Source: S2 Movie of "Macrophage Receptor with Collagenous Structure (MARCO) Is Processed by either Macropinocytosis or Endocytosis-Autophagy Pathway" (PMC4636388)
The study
MARCO is a plasma membrane receptor that macrophages use to take up un-opsonized particles such as silica or polystyrene beads. The authors study what happens to the receptor inside cells, using Chinese hamster ovary cells (CHO-K1) stably transfected with mouse MARCO tagged with GFP. They vary the culture medium and add drugs or amines, then image the cells live or fixed.

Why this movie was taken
To follow GFP-MARCO over short times in living cells kept for 15 h with 4 mM ammonium carbonate, a source of membrane-permeable ammonia. Green is GFP-MARCO, the only marker; nothing labels the nucleus or other organelles. It is a single field of cells in a plastic culture dish, seen with an inverted fluorescence microscope (not confocal). Taken in real time at 5 frames per second; no clock is printed. Scale bar 50 µm. The white arrows were added by the authors to point out small fluorescent puncta.

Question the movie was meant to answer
Where is the GFP-MARCO signal in these treated cells, and does its position change over seconds; if so, where, in what direction and how fast?

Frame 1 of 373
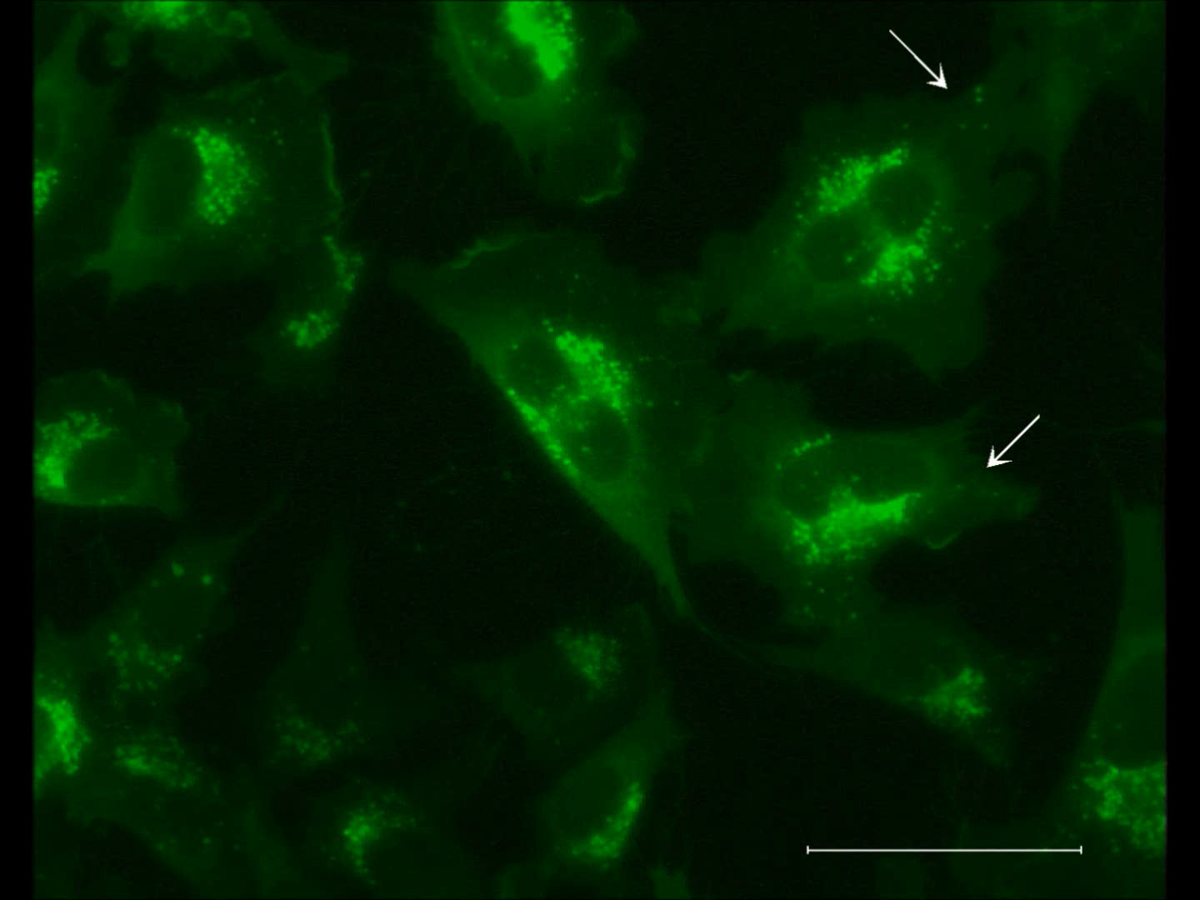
These CHO cells carry most of their bright GFP-MARCO on crowded small vesicles beside the nucleus, with only a few puncta out in the thin cytoplasm. MARCO is a membrane receptor: it is made in the ER, passes through the Golgi to the cell surface, and can be internalised into endosomes, then recycled or sent to lysosomes. In other cells, microtubule motors carry such vesicles, dynein inward toward the centrosome and kinesins mostly outward.

Ammonia crosses membranes and traps protons inside acidic organelles, raising their pH and often swelling them. After 15 h, the vesicles are therefore probably endosomes or lysosomes holding receptor that is poorly degraded or recycled, though without an organelle marker a Golgi contribution remains possible.

The clusters cap or flank dark, unlabelled nuclei, and in cells with two nucleus-like voids they also fill the gap between them. Some receptor probably remains at the surface: faint signal outlines the spread cells, and brighter rims mark edges that may be ruffled, where folded membrane stacks up in widefield. Brightness varies between cells, probably with expression level.

The arrows mark sparse peripheral puncta, isolated enough to track. One frame cannot show whether they move; the coming seconds test that, and its direction and speed.

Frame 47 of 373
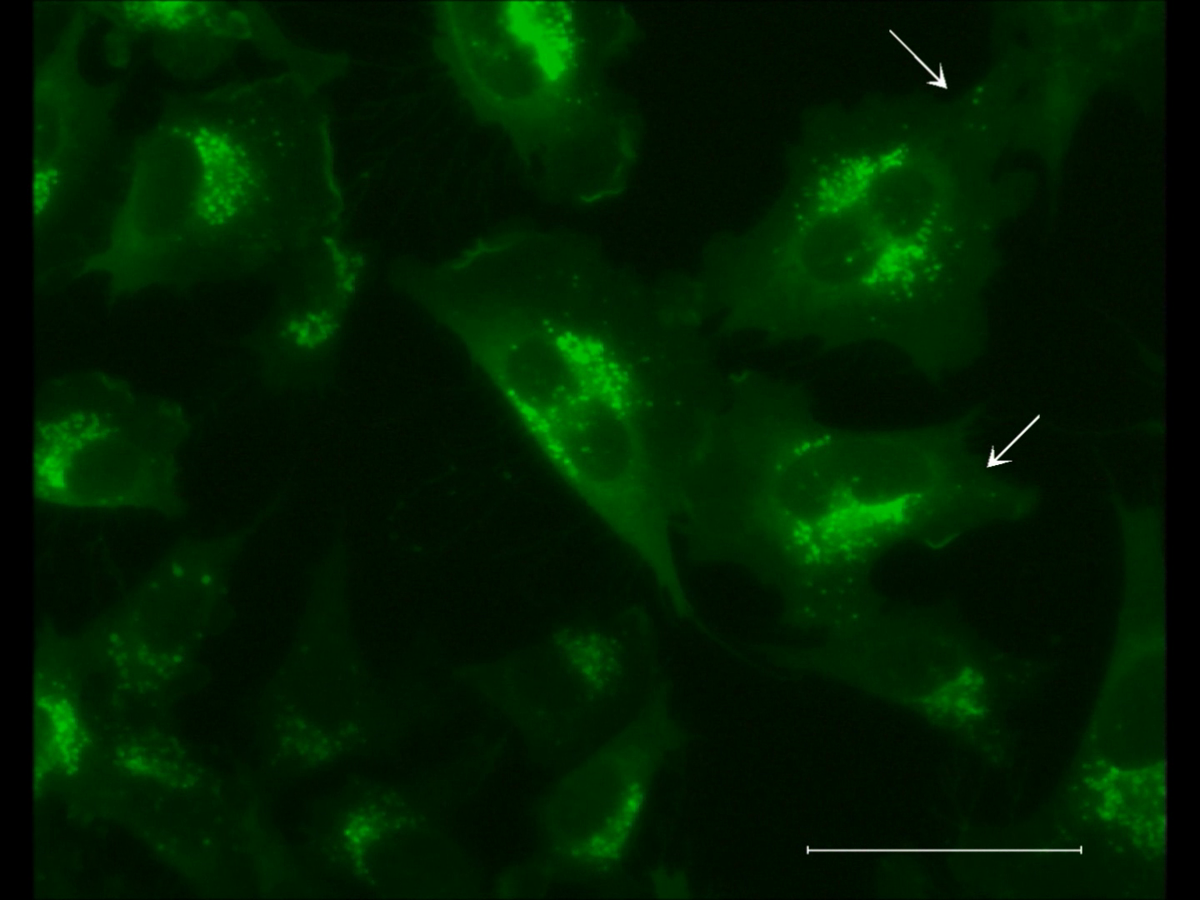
Over these first 1.5 seconds or so, the cells hold their main GFP-MARCO store in place while a few outlying vesicles already move. The interval is this short because each camera image, taken at 5 per second, fills about six frames of the file. The clusters beside the nuclei and the short row of vesicles along one nuclear edge keep their arrangement. Of the two bright puncta by the upper arrow, the outer one stays put and its neighbour starts to separate from it, by about 0.6 µm. The vesicle at the lower arrow has hardly moved.

In the cell at the top of the field, one vesicle travels about 2 µm away from the edge of the store, roughly 1.4 µm/s. In other cells, dynein-dynactin averages about 1.2 µm/s in runs of a few micrometres (PMC13016606), and kinesins reach similar speeds, so microtubule motors can easily explain this step. Most other vesicles are probably tethered, crowded, or pausing between runs, although exchange of single vesicles inside the dense clusters could go unseen.

The stable clusters fit a store built up before filming. Cell edges and ruffle-like rims barely change, so vesicle movement can be judged against a nearly stationary cell.

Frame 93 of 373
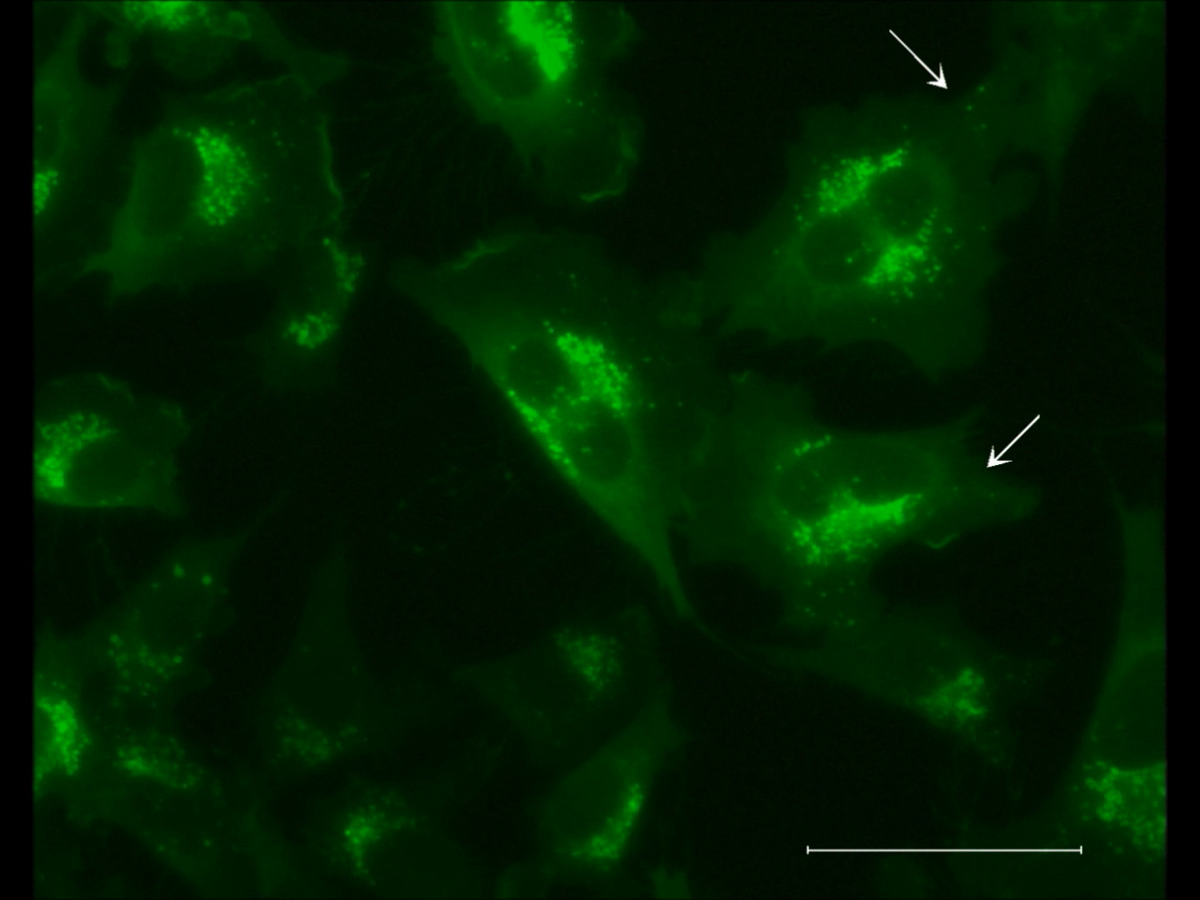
The cells keep their main GFP-MARCO store in place for another 1.5 seconds, while vesicles at both arrows set off toward the cell body. At the upper arrow, the inner of the two bright puncta pulls away from its stationary partner and moves about 1.6 µm toward the two-nucleus cell's store, roughly 1.1 µm/s. At the lower arrow, the vesicle nearer the nucleus begins to move inward too, by about 0.7 µm, while another nearer the cell tip stays within about 0.2 µm.

A directed move at this speed fits a microtubule motor, probably dynein because microtubules usually have their minus ends near the nucleus. Diffusion or jostling would be unlikely to carry a vesicle so far in one direction while its neighbour stays still. Not all traffic runs inward: a fainter punctum closer to the upper cell's body drifts sideways and outward toward another, and the scattered puncta below the lower arrowed cell's cluster shift in mixed directions.

Peripheral vesicles have more freedom than those packed beside the nucleus, where the cluster outlines and the row along the nuclear edge persist.

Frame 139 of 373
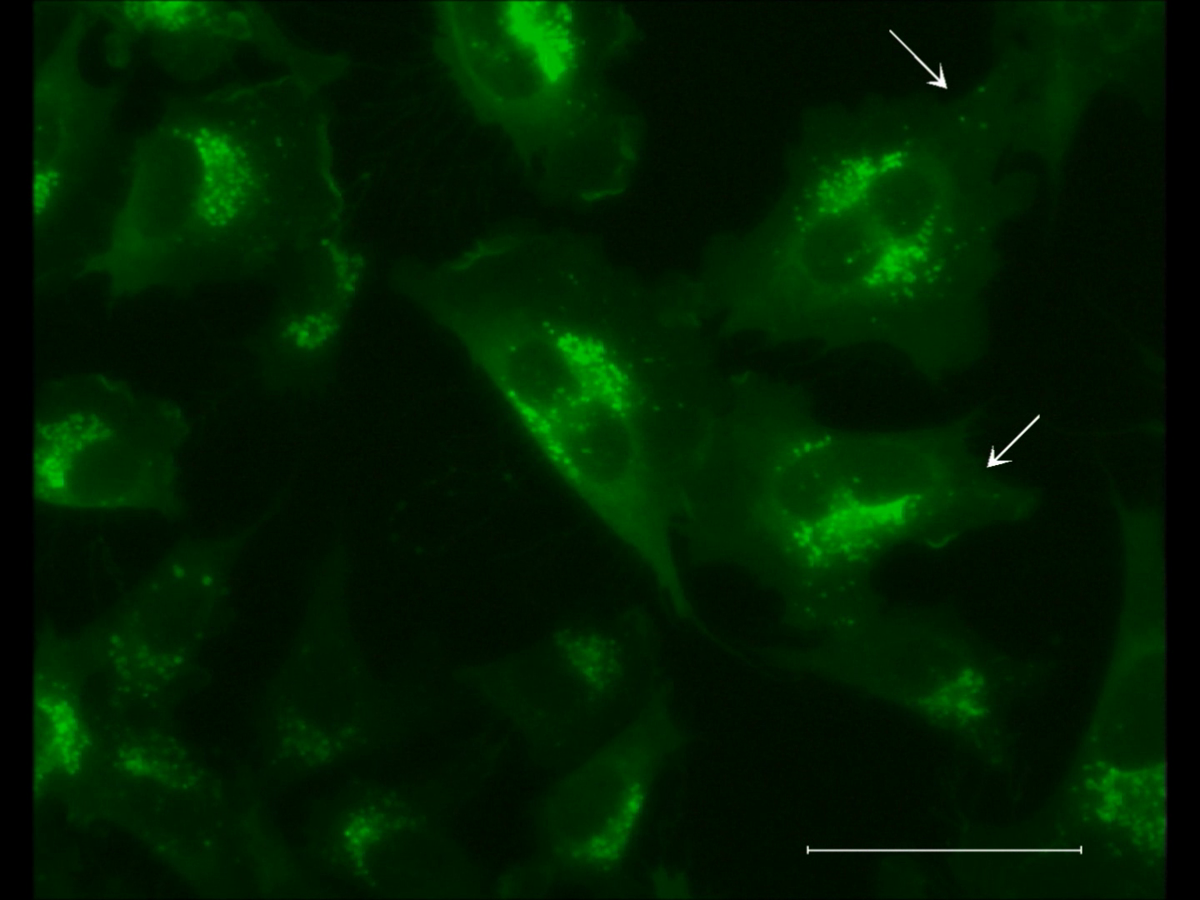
One vesicle near the upper arrow makes its fastest inward run here, about 2.2 µm toward the two-nucleus cell's store in 1.5 seconds, or 1.5 µm/s. It can be followed from image to image, and its former partner at the cell margin stays put, so neither focus exchange nor whole-cell drift explains the move. The speed fits a dynein-driven run along a microtubule, although no microtubule or motor is labelled.

The vesicle at the lower arrow keeps heading for its cell's cluster, by about 1.1 µm at 0.7 µm/s. Two vesicles in different cells are thus being carried inward together in time. Nearby, the fainter upper punctum that was drifting outward reaches its neighbour and the two overlap.

The perinuclear clusters and the row along the nuclear edge persist after nearly 5 s, so most stored receptor shows no net redistribution. Vesicles there are probably crowded or tethered, although single-vesicle exchange inside a cluster would be hidden.

The curled rim on the lower arrowed cell bends into a sharper kink, suggesting that its receptor-bearing membrane is being remodelled, probably by actin. No vesicles are seen leaving this edge.

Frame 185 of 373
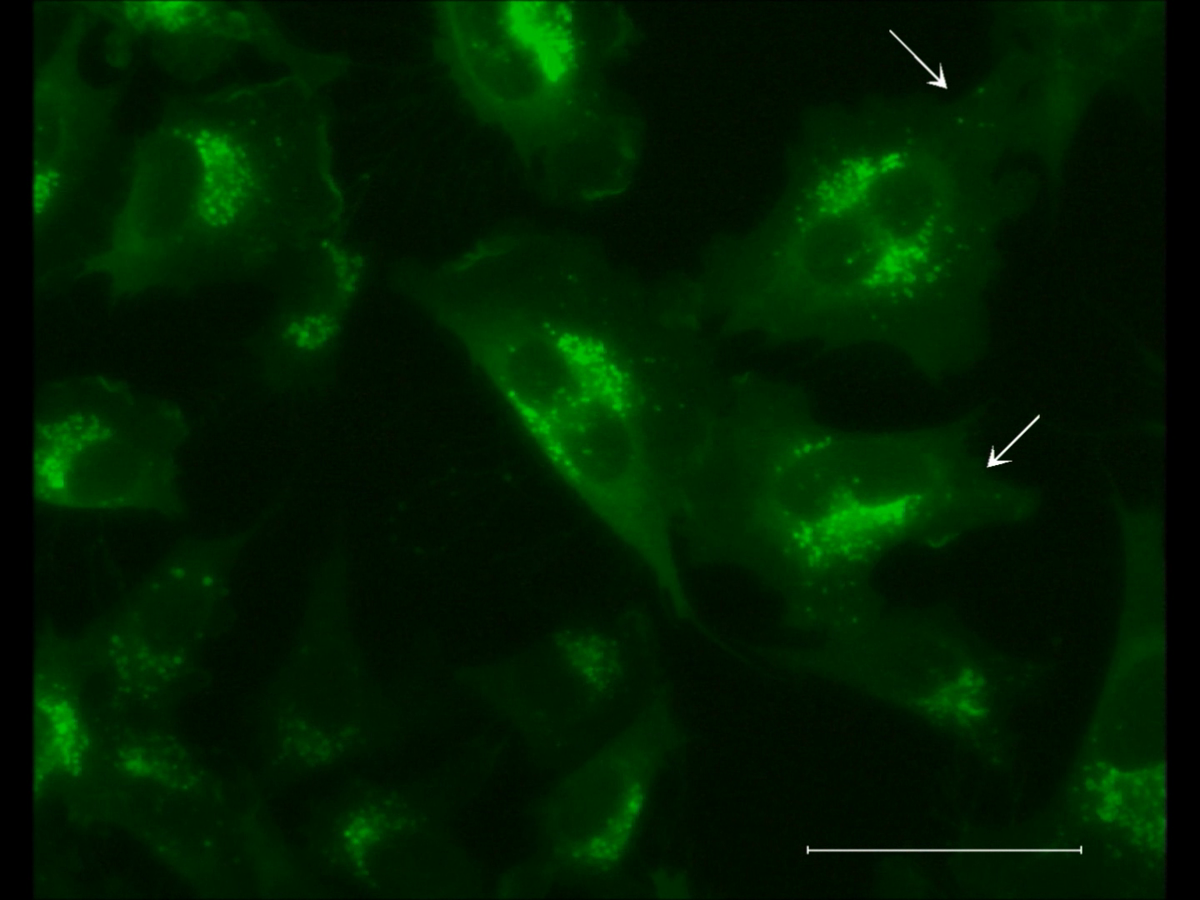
The moving vesicles slow down but do not stop, while the cells keep most of their GFP-MARCO in the perinuclear store, now for about 6 s. The upper-arrow vesicle and the lower-arrow vesicle each advance about 0.7 µm farther inward, at roughly 0.4 µm/s. In other systems, cargo carrying both dynein and kinesin alternates runs with slow or paused phases (PMC10662051), and that pattern fits here better than either steady delivery or confined jostling.

Other vesicles travel outward. The two overlapping puncta near the upper arrow separate again, and one emerges on the side away from the nucleus. In the cell at the top of the field, the vesicle that left the store earlier goes another 1.7 µm outward at about 1.1 µm/s. Traffic in these treated cells is therefore bidirectional, probably shared by dynein and kinesins.

Both clusters of the two-nucleus cell and the row along the nuclear edge of its arrowed neighbour keep their outlines. The kinked rim of the lower arrowed cell largely persists, and it has not visibly released vesicles.

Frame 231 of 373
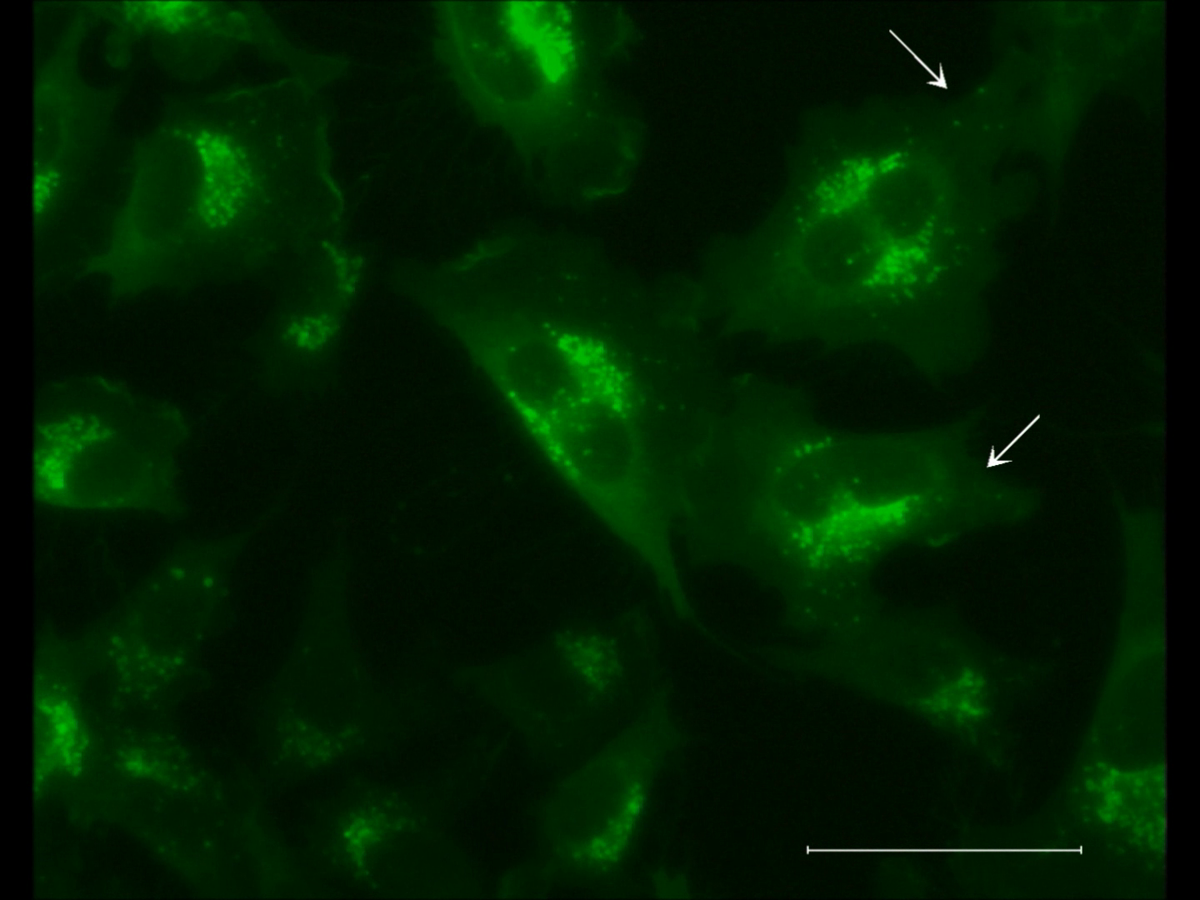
The lower arrowed cell now carries its tracked vesicle inward in a clear run, about 1.7 µm toward the perinuclear cluster in 1.5 seconds, or 1.1 µm/s. The upper-arrow vesicle also keeps moving toward the cell body, by about 0.9 µm at 0.6 µm/s, while the punctum at the margin holds its place. The two cargoes speed up at different moments, so each is probably driven by its own motors rather than by a shift of the whole cell or its cytoplasm. The fainter vesicle that had separated from its neighbour near the upper arrow moves another 1.5 µm the opposite way, outward.

The perinuclear store itself stays parked after nearly 8 s: both clusters of the two-nucleus cell and the row along its arrowed neighbour's nuclear edge persist. A few puncta also sit within the dark nuclear outlines and stay nearly fixed. They are probably vesicles in the thin cytoplasm above or below the nucleus, superimposed by widefield imaging, rather than receptor inside it.

The kinked rim of the lower arrowed cell looks flatter and fainter, so the fold may be relaxing as actin remodels the edge, although a focus change could contribute. No vesicle visibly leaves it.

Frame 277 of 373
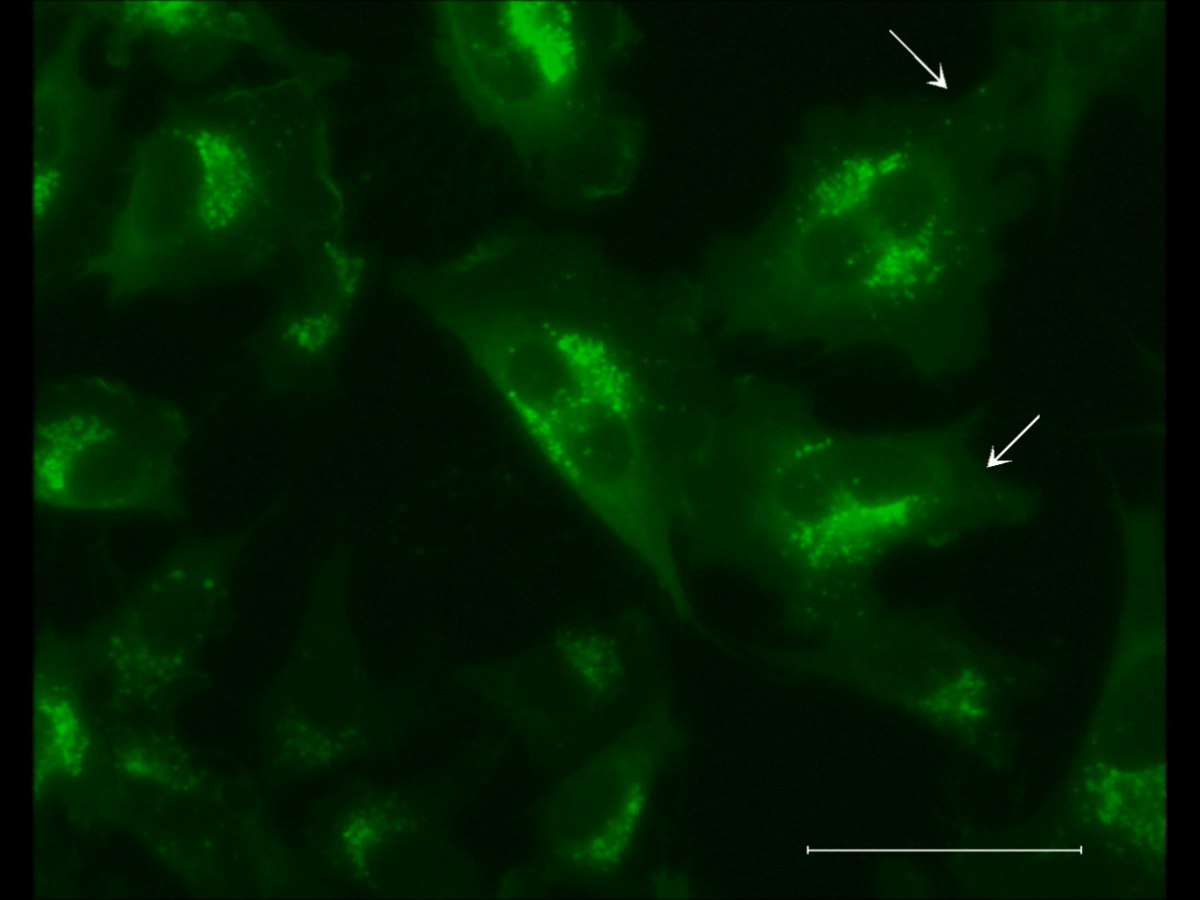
Peripheral vesicles now move fastest in directions other than straight inward, while the cells keep their stored GFP-MARCO parked through about 9 s. The central cell sends one vesicle about 2.4 µm farther from its perinuclear store at 1.6 µm/s, speeding up a slow outward drift that began near that store. A kinesin on a microtubule is the likeliest driver. In the cell at the top of the field, the vesicle that had travelled outward turns round and comes back about 2.2 µm at a similar speed. The same cargo can thus switch direction, as motor-driven cargo does elsewhere.

Near the upper arrow, the tracked vesicle goes about 1.3 µm, mostly sideways relative to the nucleus and slightly inward, perhaps along an oblique microtubule. It now lies about 6-7 µm from where it started, and the margin punctum is still in place. The lower-arrow vesicle slows, gaining about 0.5 µm toward its cluster.

The row along the arrowed neighbour's nuclear edge and the puncta overlying the nuclei stay almost fixed relative to the cell, so limited mobility is not confined to the dense clusters. The lower cell's rim broadens from a thin line into a blurred crescent, and no vesicle visibly leaves it.

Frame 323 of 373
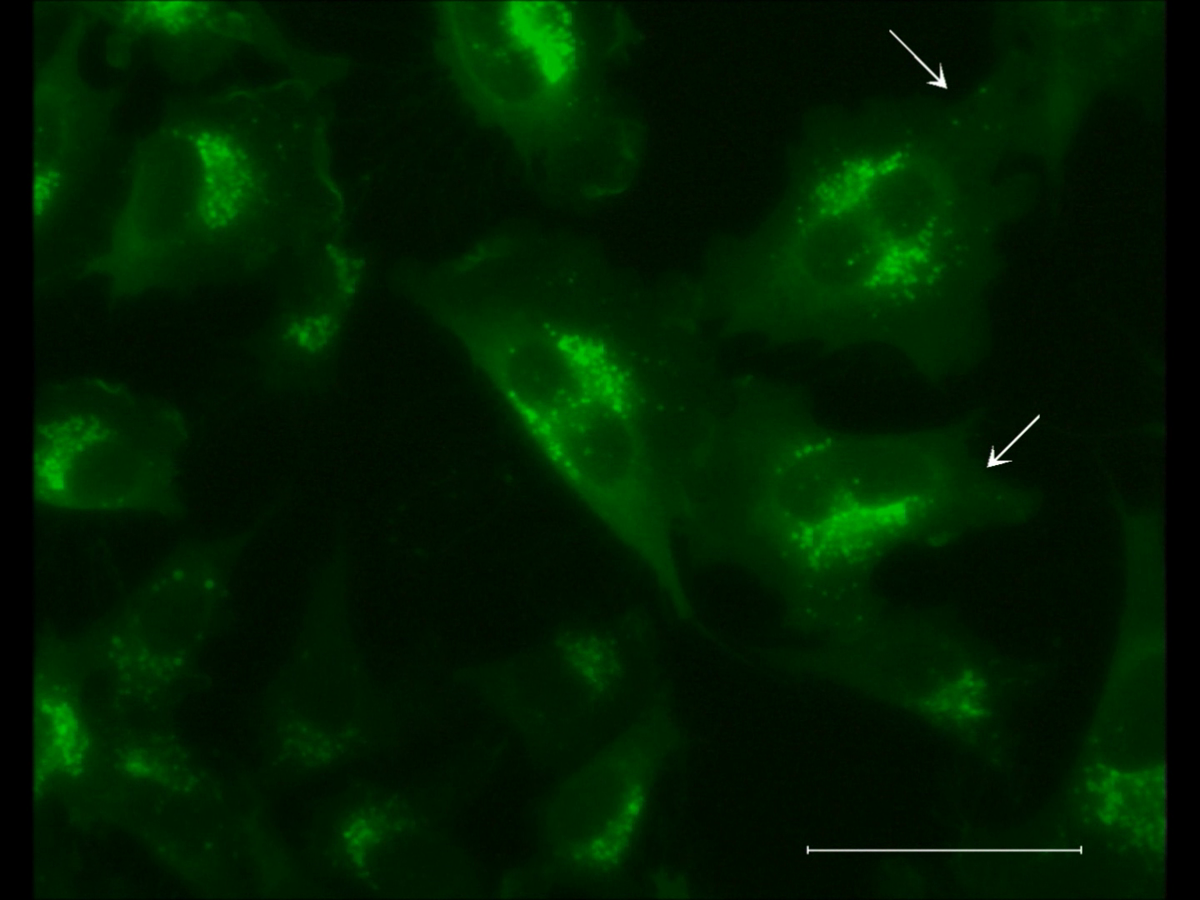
Near the upper arrow, the vesicle that had travelled inward stops and turns back, while the lower-arrow vesicle keeps closing on its cell's store. The upper vesicle reached its farthest point, about 7 µm from its start, early in this interval and now lies about 1.1 µm back, sideways and slightly outward. It was followed continuously through the turn, so this is one cargo reversing, probably as kinesin takes over from dynein. The lower vesicle moves about 1.2 µm inward at 0.7 µm/s. The central cell's vesicle goes another 1.6 µm outward, and the top cell's continues back toward its store. A faint punctum at the lower margin of the two-nucleus cell also darts about 3 µm inward in roughly a second before it is too dim to follow.

The perinuclear clusters, the row along the arrowed neighbour's nuclear edge and the puncta overlying nuclei stay parked at almost 11 s. These vesicles may be receptor held in ammonia-loaded endosomes or lysosomes. Perinuclear lysosomes are, however, less mobile than peripheral ones in other cells (PMC12864862), so the parked store need not be an ammonia effect. Without an untreated cell or an organelle marker, this movie cannot decide.

